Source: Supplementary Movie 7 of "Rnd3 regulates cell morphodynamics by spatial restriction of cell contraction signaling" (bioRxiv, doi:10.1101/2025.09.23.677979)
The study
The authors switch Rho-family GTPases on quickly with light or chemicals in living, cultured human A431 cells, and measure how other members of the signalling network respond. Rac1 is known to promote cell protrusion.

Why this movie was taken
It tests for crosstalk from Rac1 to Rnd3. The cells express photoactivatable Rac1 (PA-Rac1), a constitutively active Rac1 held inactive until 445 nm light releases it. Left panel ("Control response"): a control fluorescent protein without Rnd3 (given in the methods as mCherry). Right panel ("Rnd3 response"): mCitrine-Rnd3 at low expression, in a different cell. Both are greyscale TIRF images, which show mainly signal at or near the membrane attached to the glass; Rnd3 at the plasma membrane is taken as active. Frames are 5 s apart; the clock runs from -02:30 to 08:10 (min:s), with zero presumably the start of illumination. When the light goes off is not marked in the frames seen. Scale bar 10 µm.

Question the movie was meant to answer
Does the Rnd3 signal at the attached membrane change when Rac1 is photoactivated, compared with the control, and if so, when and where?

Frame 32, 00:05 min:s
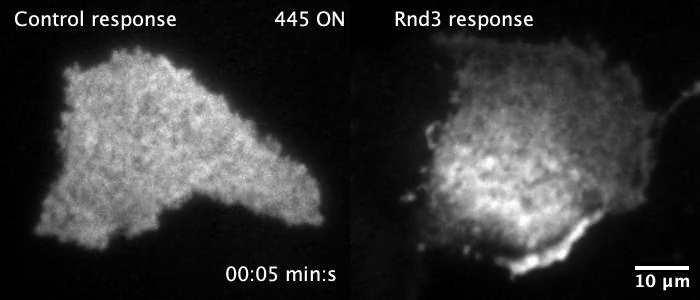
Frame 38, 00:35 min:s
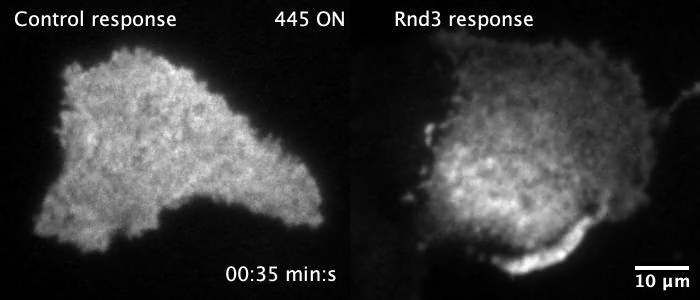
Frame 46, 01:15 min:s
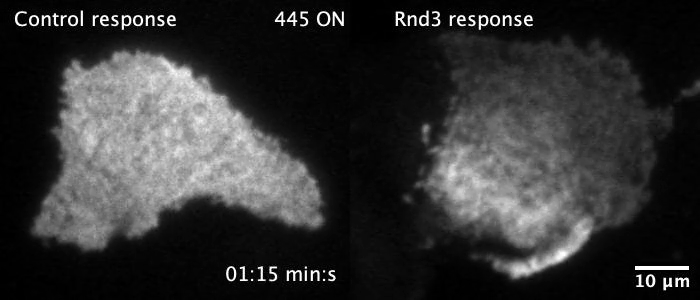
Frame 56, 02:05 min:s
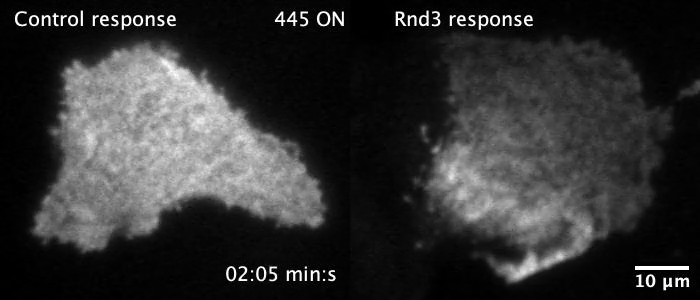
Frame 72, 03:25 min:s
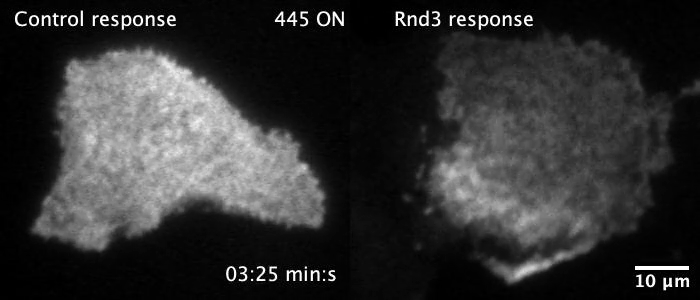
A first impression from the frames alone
Rnd3 at the attached membrane falls and returns with the Rac1 light pulse. Seen: after about a minute of flat baseline, Rnd3 beneath the body starts falling 10-15 s after light-on. It plateaus about 43% lower while the light is still on, starts rising within about 20 s of light-off, and is back at its pre-light level by about 07:50. mCherry in the control cell does not follow. Known: Rac1 promotes protrusion, and Rnd3 at the plasma membrane opposes RhoA. Inference: active Rac1 lowers membrane Rnd3 reversibly, so a protrusion signal would remove a brake on contraction. This could help couple protrusion to later retraction. One cell and a soluble control cannot exclude lifting of the ventral membrane.

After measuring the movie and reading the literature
Active Rac1 reversibly strips Rnd3 from the membrane
When light switches on the protrusion signal Rac1 in one cell, the signal of the contraction-blocking protein Rnd3 at the glass-attached membrane falls by over a third and returns after the light goes off; this is real, but it is the source paper's own stated result and this very cell is plotted in its Figure 3h.

Rnd3 restrains the contraction signal RhoA and is taken to act at the plasma membrane. The question is whether switching on Rac1, a protrusion signal, changes how much Rnd3 sits there. Two tests that would settle the cause are missing from the material: a membrane-anchored reference in the same cell, and a light-insensitive Rac1.

The change itself is there, in 1 of 1 Rnd3 cells. The light label runs from clock 0 to about 250 s. Under the body, Rnd3 is steady for the last 45 s before light, falls from 10 s after light-on with a time constant of about 64 s, and reaches -38%. It starts back about 15 s after light-off and is at its pre-light level by 07:50. The one control cell stays within about 2%. 54 of 55 body tiles fall. Two corrections: 43% suits only the brighter pixels, and the first minute of the movie declines by about 10% before the flat stretch. Averaged over the whole footprint, Rnd3 ends 4.8% low.

Spreading cannot explain it: area rises about 8% while integrated signal drops by a third. Bleaching would not reverse. Lifting is harder. Preserved texture excludes defocus but not simple dimming. The better evidence is Movie 6, where active Rac1 is recruited chemically: Rnd3 falls 17.0% while mCherry in the same cell falls 2.4%. That movie's return is muddied by a jump at competitor addition. The paper's drug tests leave the fall intact without actin polymerisation or ROCK, and remove or reduce it with a broad kinase inhibitor and PAK inhibitors. Best explanation: Rac1, through PAK, displaces Rnd3 from the membrane. Movement into the cytosol and release of RhoA are untested in this cell.

None of this is new relative to the source. Figure 3h shows these two cells with the same trace, and Figure 3f shows that this cell responds more strongly than the average of about -15%. The text calls the suppression fully reversible. The Discussion and Figure 7c propose that Rac removes Rnd3 locally and permits later retraction, consistent with Rnd3 being low in protrusions in Figure 2. Earlier work showed kinase-driven loss of membrane Rnd3, and the same laboratory showed Rac1 activating Rho.

One leftover is not quantified in what I read: the loss is larger in the middle of this cell (-51%) than near its edge (-27%). It weakens when brightness is matched and does not repeat in Movie 6, so it gets little weight. A membrane-anchored fluorophore in the same cells, analysed by distance from the edge, would test both this and lifting.

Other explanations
1. Lifting of the ventral membrane, about 0.05. For: no membrane-anchored reference, and the control is another cell. My texture test cannot exclude it: calibrated on this movie, blur lowers relative texture (0.090 to 0.071 at 2 px) but pure dimming leaves it at 0.090, so the preserved texture (0.088-0.098) excludes defocus only. Against: the footprint grows about 8-10% in both cells; in Movie 6 same-cell mCherry, which lifting should also dim, changes -2.4% against -17.0% for Rnd3; latrunculin does not block the fall.
2. Bleaching by or crosstalk from 445 nm, about 0.01. Against: it reverses, kinase inhibitors block it under the same light, and it occurs without blue light.
3. Continuation of the early drift, under 0.01. For: an early decline of about 10% exists. Against: slope -0.3%/min just before light, then -23% in 60 s, then return.
4. Dilution by spreading alone, under 0.01: area +8%, integrated signal -33%.
5. Rac1 to RhoA to ROCK to Rnd3 as main route, about 0.03. ROCK acts on Rnd3, but the ROCK inhibitor does not reduce the fall.

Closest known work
Nearest: the source preprint (10.1101/2025.09.23.677979, opened): same cell, same claim. Nothing in the handed finding is left as new.
PMC3690454 (opened, passages): phosphorylation by ROCK or PKC and 14-3-3 binding move Rnd3 from plasma membrane to cytosol. Same: kinase-driven loss of membrane Rnd3. Differs: no Rac1 or PAK driver in the returned passages, and no minute-scale reversible live response there.
PMC10724141 (opened, passages): same lab, PA-Rac1 in A431; Rac1 activates Rho and recruits Arhgef11/12; PA-Rac1 described as homogeneous in the membrane; GEF recruitment compared in peripheral versus central areas. Differs: no passage on Rnd3 returned.
PMC7380942 (not opened, abstract): Rac1 inhibits RhoA through PAK; no Rnd3 in the abstract.
Five searches run, with no earlier report of Rac1 or PAK lowering membrane Rnd3 seen; they cover openly licensed titles and abstracts only.

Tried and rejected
Duplicated frames, background drift, saturation count. Spreading and integrated signal. Texture as a test of lifting: withdrawn, because calibration shows it detects blur but not dimming. Centre-deeper gradient: not removed by constant offsets, weakened by brightness matching, not reproduced in Movie 6. Travelling wave or later onset: no, fitted fall delays are -2 to 10 s and rises start at 263-270 s at all depths. Bright lower strip: its 99th percentile also falls from about 236 to about 150 and returns, but it moves. Late rise above baseline in the interior (+9%) comes with a deficit near the edge (-12%), so not read as an overshoot; the paper's many-cell mean also ends about 5% above baseline. Movie 6 recovery kinetics: not used, because of the jump at competitor addition.

